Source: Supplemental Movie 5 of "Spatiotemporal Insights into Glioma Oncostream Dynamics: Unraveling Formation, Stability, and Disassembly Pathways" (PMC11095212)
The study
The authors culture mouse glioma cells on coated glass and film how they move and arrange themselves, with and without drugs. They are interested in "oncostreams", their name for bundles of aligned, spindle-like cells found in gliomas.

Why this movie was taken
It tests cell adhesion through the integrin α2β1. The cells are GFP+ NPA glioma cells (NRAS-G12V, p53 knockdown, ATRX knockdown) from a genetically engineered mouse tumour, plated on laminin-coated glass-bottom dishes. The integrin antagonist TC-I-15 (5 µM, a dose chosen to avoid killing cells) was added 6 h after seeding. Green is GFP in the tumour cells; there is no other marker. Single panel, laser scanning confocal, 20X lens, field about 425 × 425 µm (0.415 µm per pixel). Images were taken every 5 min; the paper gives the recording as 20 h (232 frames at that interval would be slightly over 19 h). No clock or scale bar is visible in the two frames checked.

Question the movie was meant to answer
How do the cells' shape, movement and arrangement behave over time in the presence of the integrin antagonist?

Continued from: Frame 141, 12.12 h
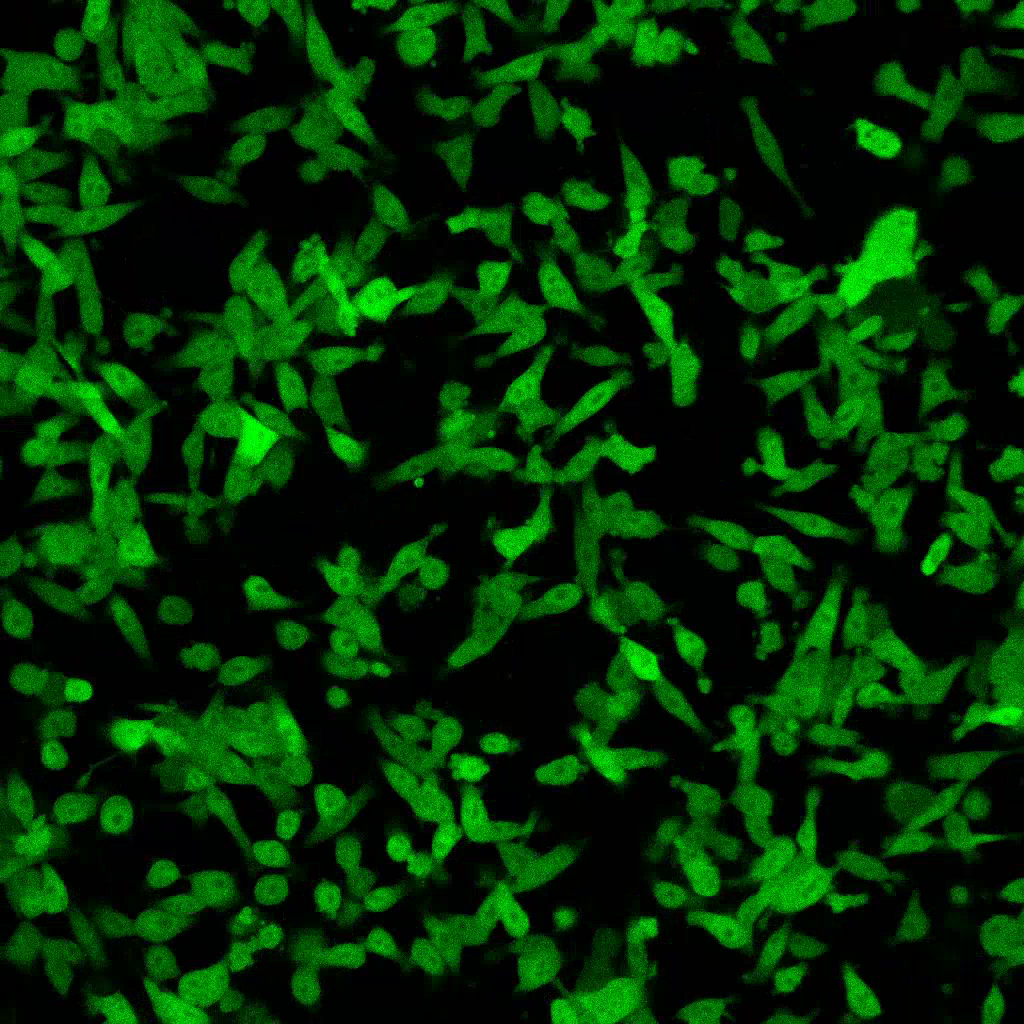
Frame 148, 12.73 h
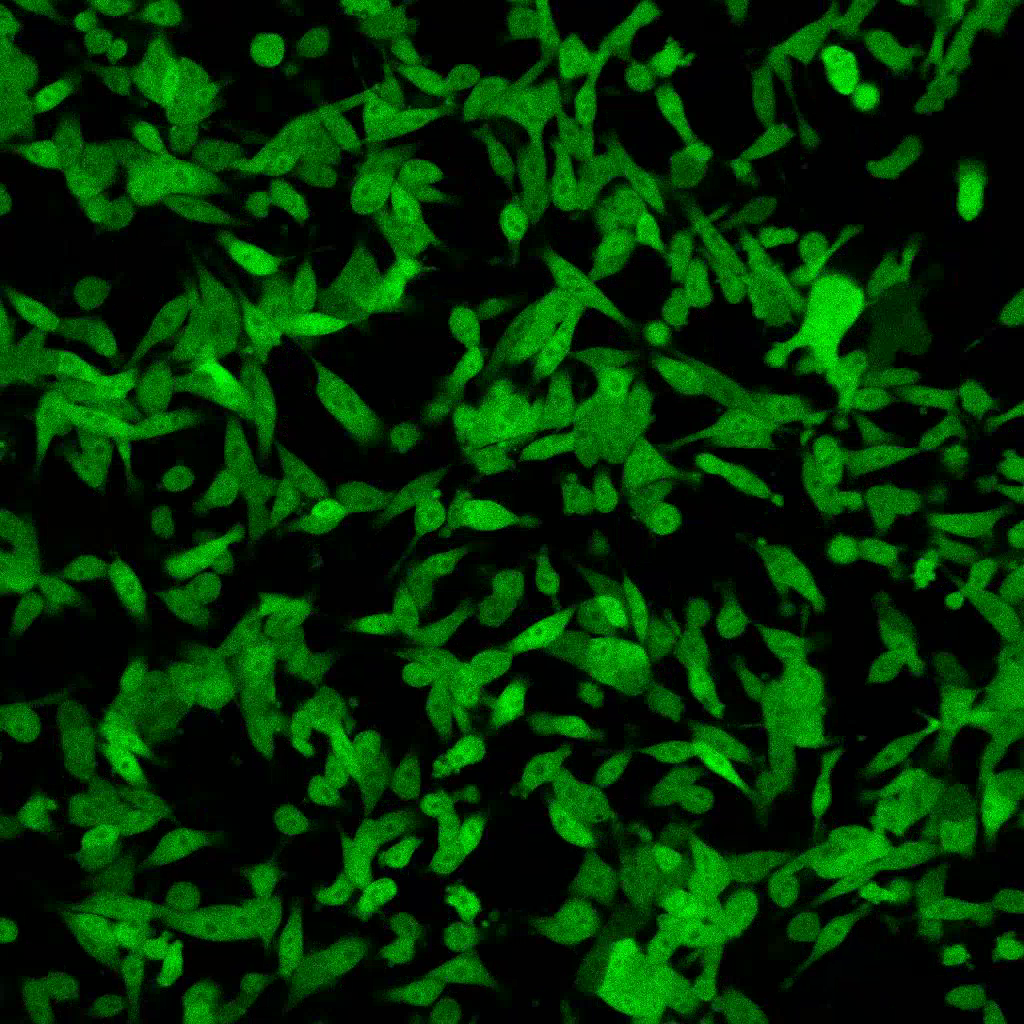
The glioma cells regain spread, tapered shapes, showing again that blebbing under α2β1 antagonism can be reversible. The tapered cell just below centre contracts into a knobbly mass at 12.21–12.29 h, smooths by 12.47 h and is a spindle by 12.64 h, as if its cortex recovered and new adhesions formed. Below it, another blebbed cell stays put from 12.47 h with small bodies beside it; this one may be dying.

At the right margin, a GFP-bright cell stretches into the clearing by 12.64 h, then shortens abruptly to a compact rod near its leading end, as expected when rear adhesions let go. The giant cell shifts only about 20 µm and ends with a rounded body and one narrow process.

Across the lower left and centre, many short cells give way to broader or tapered ones, mostly between 12.29 and 12.47 h, though a small focus change could exaggerate this. Parallel spindles remain local, with mixed axes between groups.

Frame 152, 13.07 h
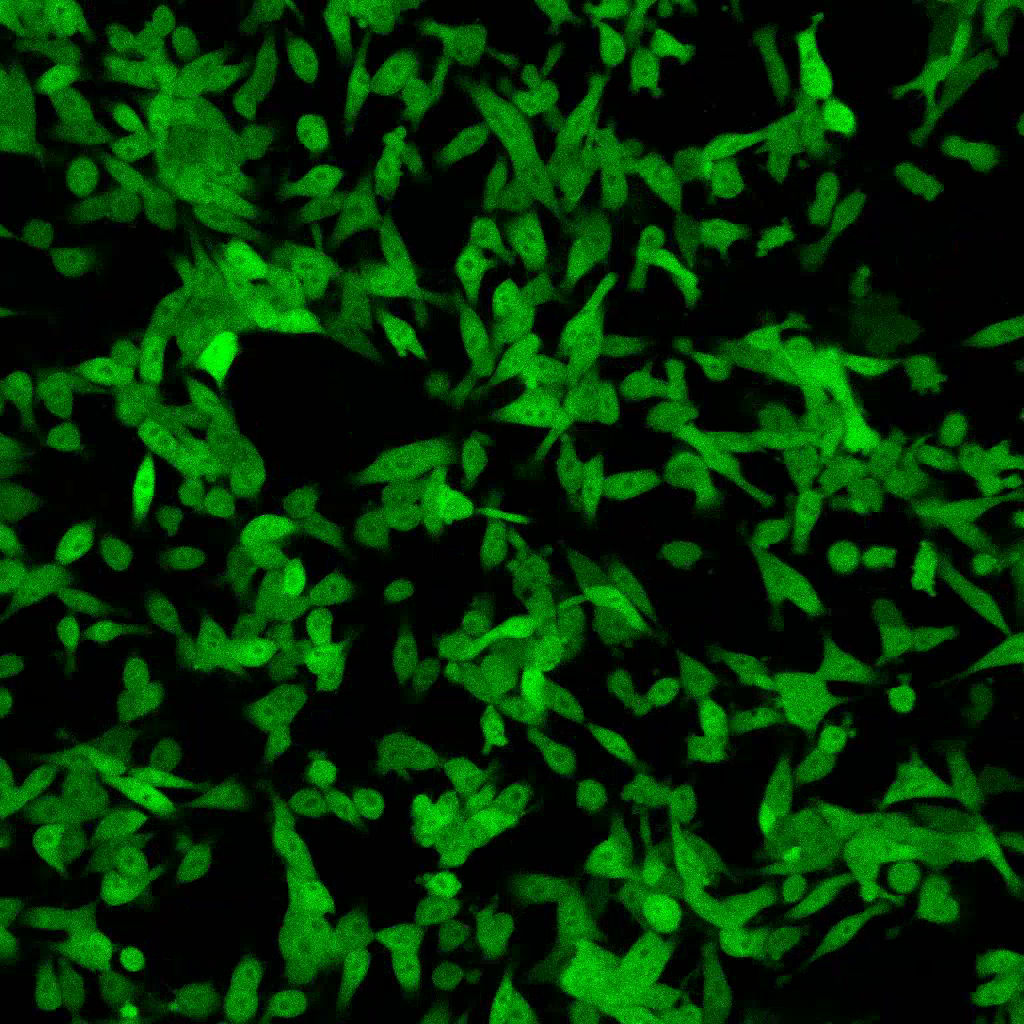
The glioma cells continue to switch between gripping and letting go under α2β1 antagonism, and many lose the spread they had just regained. Left of centre, the broad sheet in the lower half breaks into short ovals, mostly by 12.90 h, and broad cells at the centre disperse. Above it, a spindle crawls about 35 µm rightward and downward in 20 min, leaving a clearing roughly 90 µm wide. A GFP-bright cell at its margin stays put and compacts, probably as edge adhesions release.

Release is not population-wide: toward the upper right, a bright oval cell extends into a spindle by 12.90 h and stays elongated, so polarisation continues, probably through other laminin receptors. The giant cell's bright body shifts downward and merges visually with neighbours, so its outline is no longer certain.

The blebbed lower-centre cell I suggested might be dying smooths to an oval by 12.90 h, though small knobs remain at 13.07 h; that weakens the death reading. Parallel spindles remain in local groups only.

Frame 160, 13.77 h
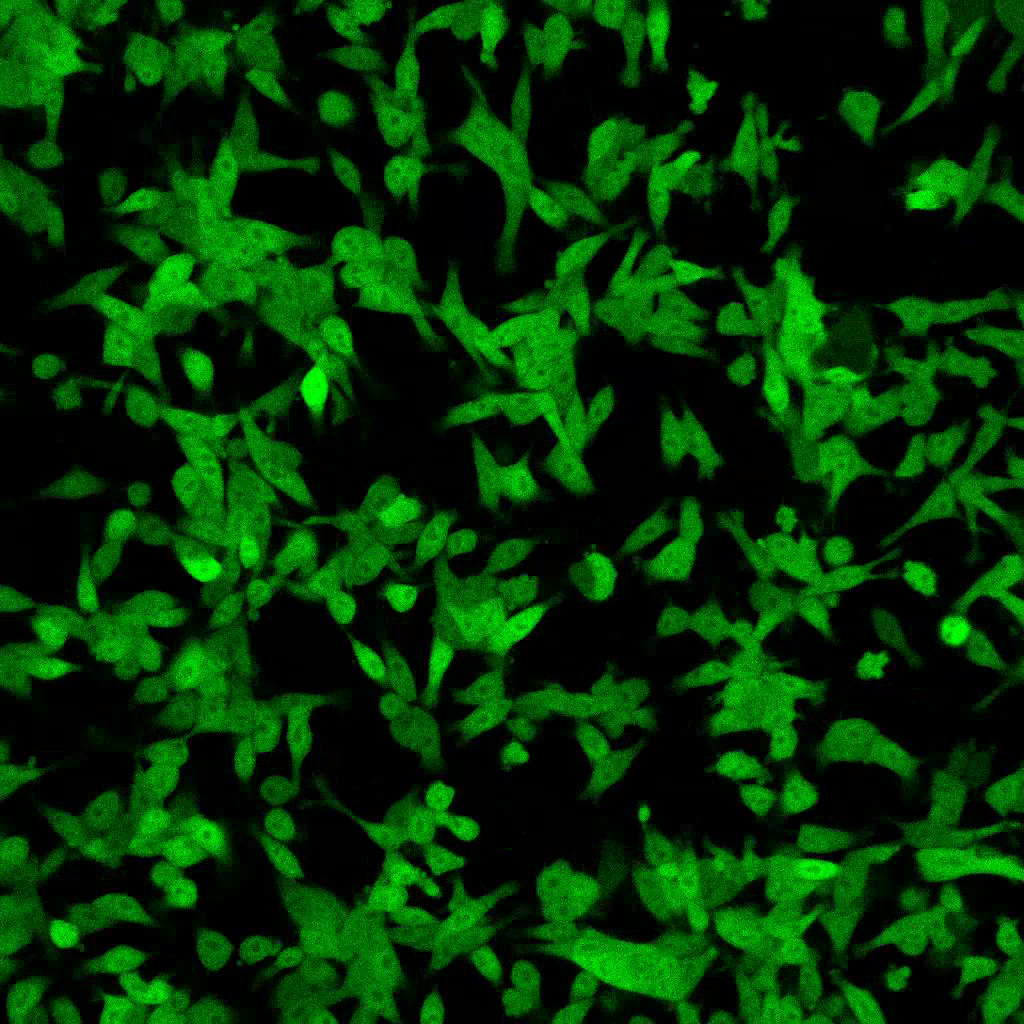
The glioma cells rebuild much of the spread they had just lost, so release under α2β1 antagonism is again only one phase of a cycle. The GFP-bright cell that had compacted at the clearing's margin flattens by 13.33 h, stretches into the gap by 13.51 h, then draws in to a short rod about 40 µm away by 13.68 h. This fits front adhesions pulling until the rear lets go. Other laminin receptors probably supply that grip. The giant cell behaves alike: its bright body is compact and knobbed at 13.25–13.33 h and stretches out again by 13.77 h.

Lower left, many short ovals become broad, angular cells by 13.33 h, but a new clearing roughly 45 µm wide opens beside them by 13.68 h. Near the bottom edge, a large bright cell or tight group rounds up, then elongates to about 70 µm.

Toward the right margin, a bright round cell about 12 µm across appears at 13.25 h, already round, where no comparable cell lay five minutes before. It may have settled from above rather than rounded up for mitosis, and no division is visible. Knobby bodies persist near the blebbed lower-centre cell's last position, leaving its fate open. Branched clusters separated by gaps, with mixed axes, still form no oncostream.

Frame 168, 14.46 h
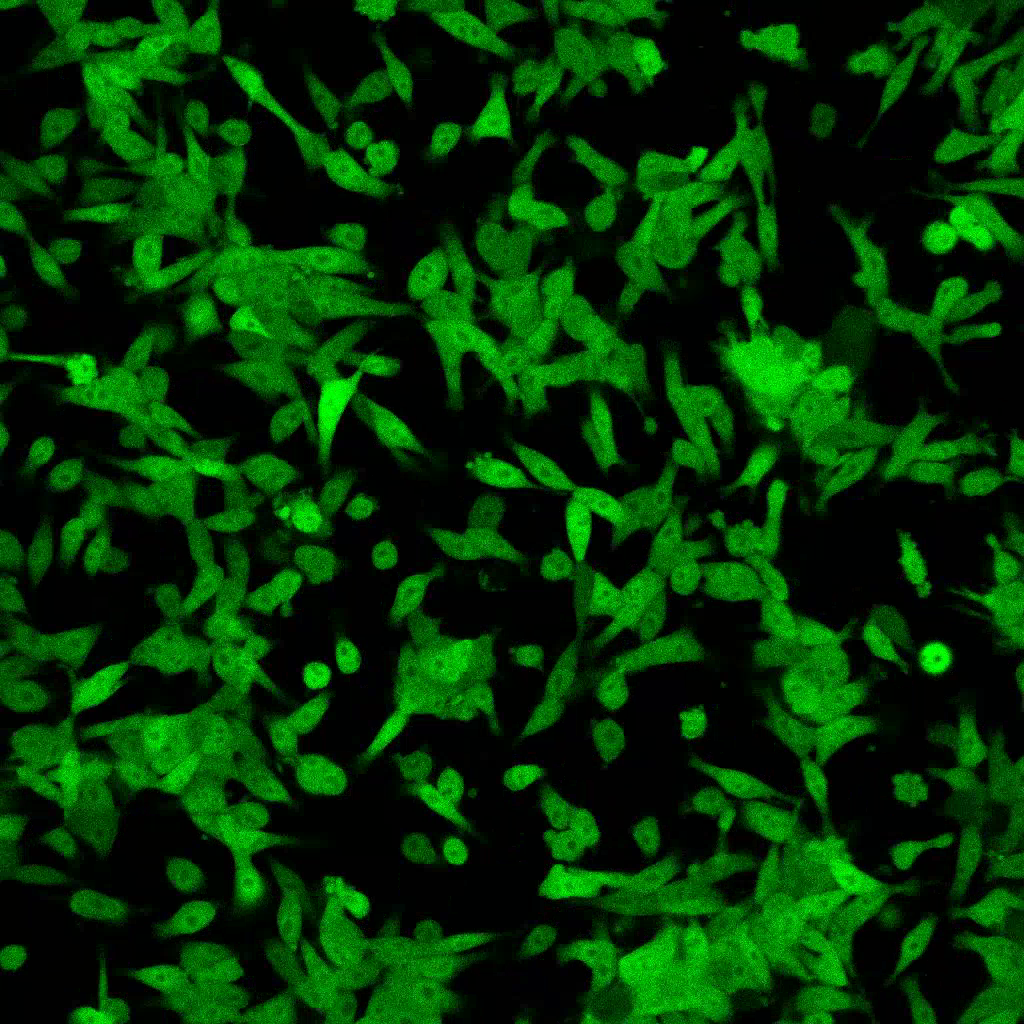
The glioma cells keep turning over their adhesions under α2β1 antagonism, but a contracted cell can also re-spread without travelling. Left of centre, the GFP-bright cell that had shortened to a rod stays put and, from about 14.03 h, pushes out a tapered tail, ending as a spindle about 45 µm long. It probably grips through other laminin receptors.

In the lower left, short cells join a broad sheet whose tapered edges point into the clearing. A thin process from the facing cluster bridges toward a spindle at 14.11–14.20 h, but the link is gone by 14.37 h and the cluster scatters, so these contacts do not hold.

Toward the right margin, the round cell has neither divided nor spread after more than an hour, and its diameter holds at about 12 µm. Only one or two tiny spots in it lack GFP, too small for a set of condensed chromosomes, so mitosis is doubtful. Above it, a bright spindle retracts to a round body by 14.29 h. A second, lobed body lies against it by 14.46 h, but the round cell has not shrunk and the newcomer emerges from beside a neighbouring cell, so this looks like two cells meeting, not daughters.

Roughly parallel spindles at upper left remain a local group.

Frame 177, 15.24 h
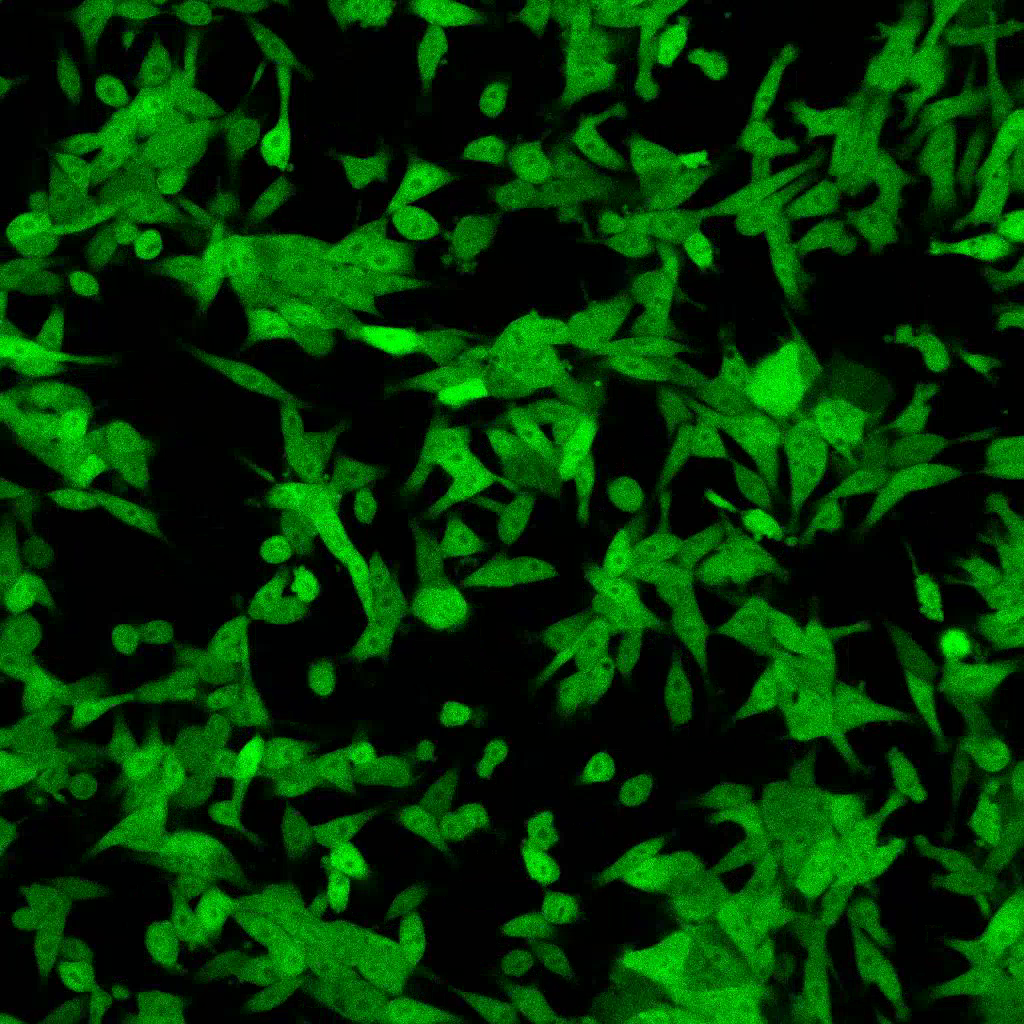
The glioma cells again turn contraction back into grip under α2β1 antagonism, and one makes the full passage. Left of centre, a heavily blebbed cell smooths into a compact block about 25 µm long by 14.72 h, then tapers to about 35 µm by 14.98 h, as if its cortex recovered and adhesions re-formed, probably through other laminin receptors. By 15.06 h its tail meets a separate spindle below, so the roughly 65 µm strand at 15.24 h is probably these two cells lying end to end.

Nearby cells do the opposite. A broad, tailed cell or tight cluster draws in to a rounded body, while its neighbours part and leave a clearing about 80 µm wide. The GFP-bright spindle shortens to a rod and moves about 35 µm to the edge of the upper-left parallel group, taking on its axis. That group lasts the whole interval, so local order can be sustained, but axes elsewhere remain mixed.

Toward the right margin, the round cell is shrinking and still undivided after about two hours, so failing attachment or death is likelier than mitosis. Above it, the two bright cells that had met re-elongate side by side, showing that rounding was again reversible.

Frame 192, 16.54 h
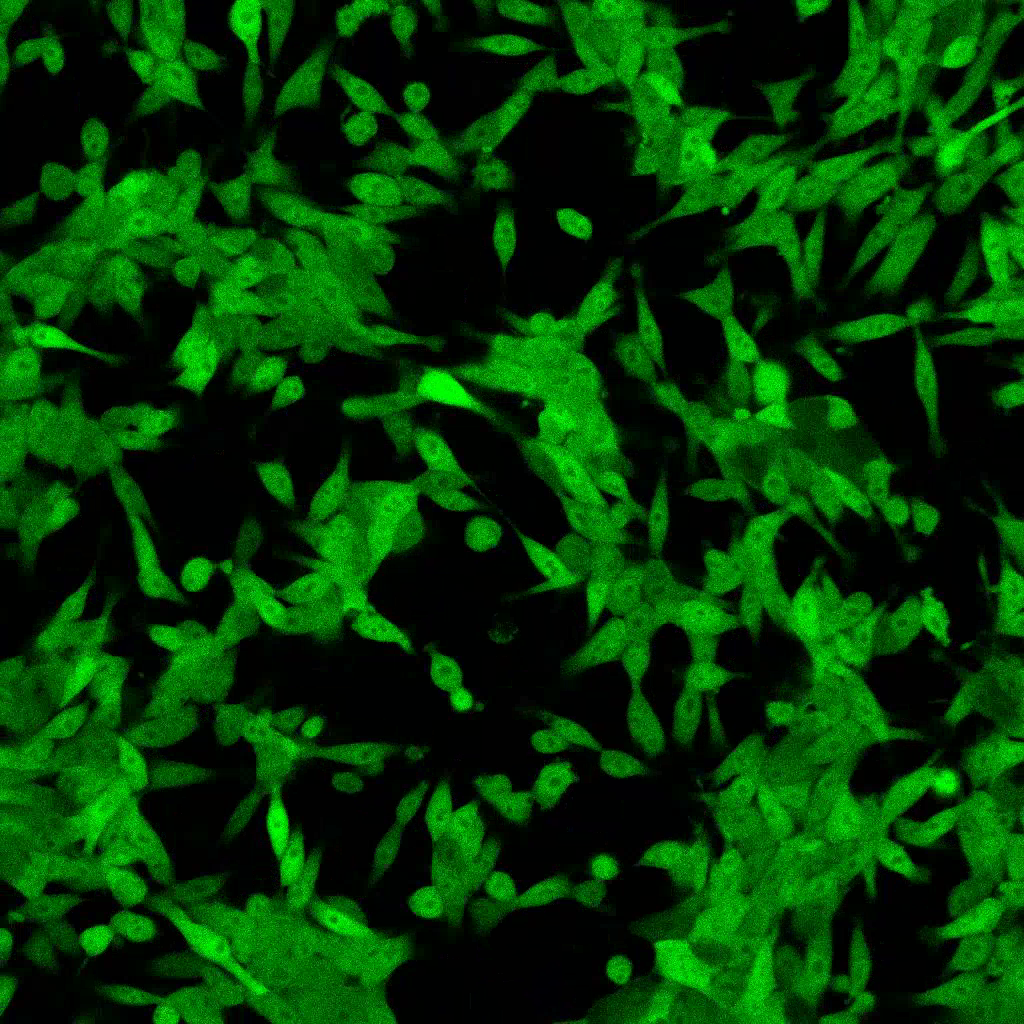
The glioma cells are slowing down and gathering into broad, touching groups under α2β1 antagonism. Their median speed falls to about 20 µm/h, roughly half its value a few hours earlier, as contacts multiply; cohesion, crowding or weaker traction could each cause this, and GFP cannot show junctions. The upper-left group stays together but becomes a wider, less clearly parallel sheet, and single ovals near the bottom edge give way to a clearing about 90 µm wide.

Toward the upper right, steep spindles give way to ones sharing an oblique axis across roughly 130 µm by 16.54 h; whether this lasts is not yet visible. Lower left, two GFP-bright neighbours touch from 15.67 h, elongate side by side by 16.28 h, then slide nearly end to end, showing contact and alignment persisting together.

Some cells fail. The giant cell's bright body becomes a smooth ball by 15.32 h and shrinks from about 23 to 17 µm across, while the GFP-faint cell beside it flattens to about 60 µm, so grip remains available to others, probably through other laminin receptors. The round cell toward the right margin is small at 15.32 h and gone by 15.41 h without dividing, so it probably died or detached. In the central clearing, a faint, speckled body stays put from 15.67 h, probably a dead cell that leaked its GFP.

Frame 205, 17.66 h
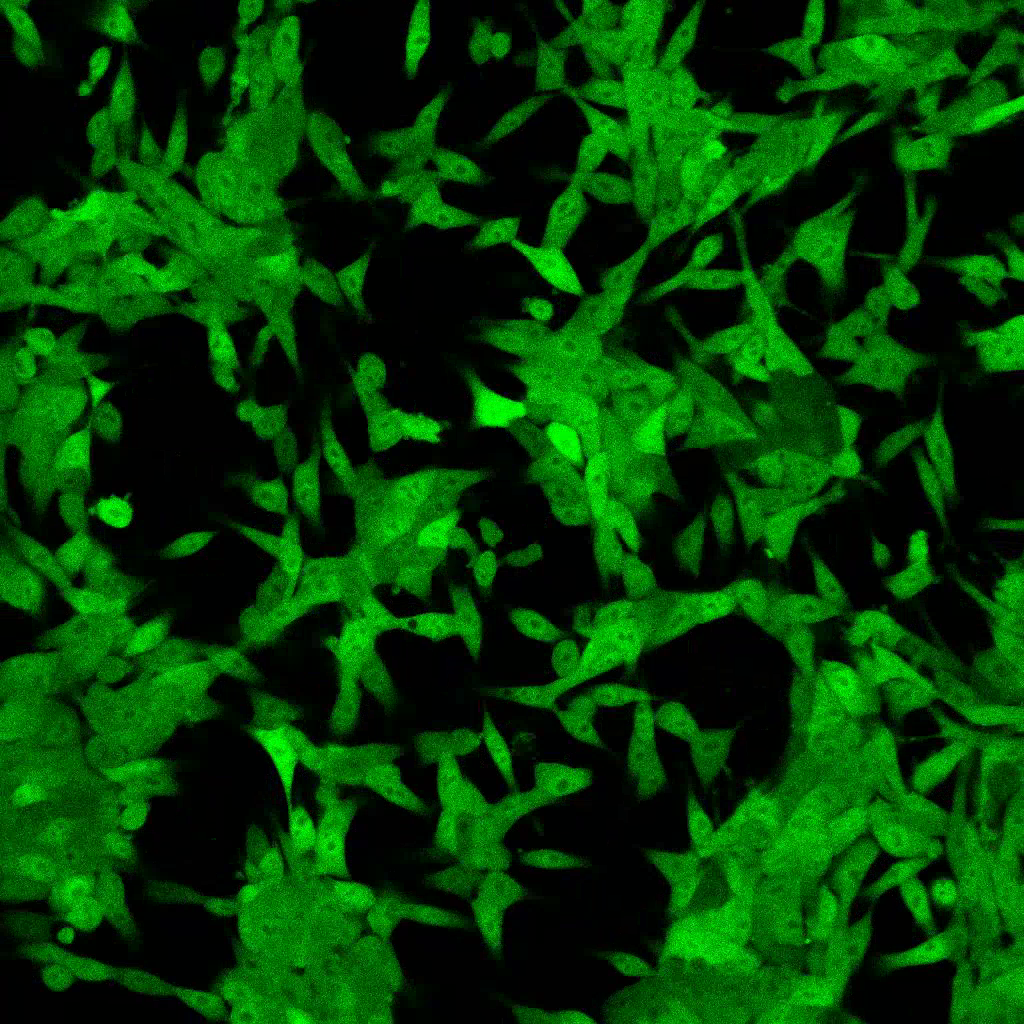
The glioma cells both divide and die while α2β1 is antagonised. A GFP-bright cell beside the central sheet retracts its tail, is rounded by 17.14 h, and is replaced by two similarly bright cells by 17.32–17.40 h. One daughter spreads and extends a process by 17.49 h, the other stays oval, and they lie about 30 µm apart by 17.66 h, re-spreading probably through other laminin receptors. Lower down, a round cell becomes two touching smaller ones by 16.71 h, but they stay small and lobed, so this may be division or fragmentation.

The shrunken ball left by the giant cell stays smooth until 16.97 h, turns lobed at 17.06–17.14 h, is reduced to fragments at 17.23 h and is then gone. Shrinking, blebbing and breaking up in that order fit apoptosis, though no death marker is present. Blebbing elsewhere remains reversible: left of the daughters, a knobbly cell smooths and broadens by 17.32 h, then looks knobbly again by 17.66 h.

Toward the upper right, the shared oblique axis persists until about 17.14 h, then a gap opens and only a narrower strand keeps it. Elsewhere, thin chains link broad sheets around clearings, suggesting that cell–cell contact organises the population into a network rather than an extended oncostream.

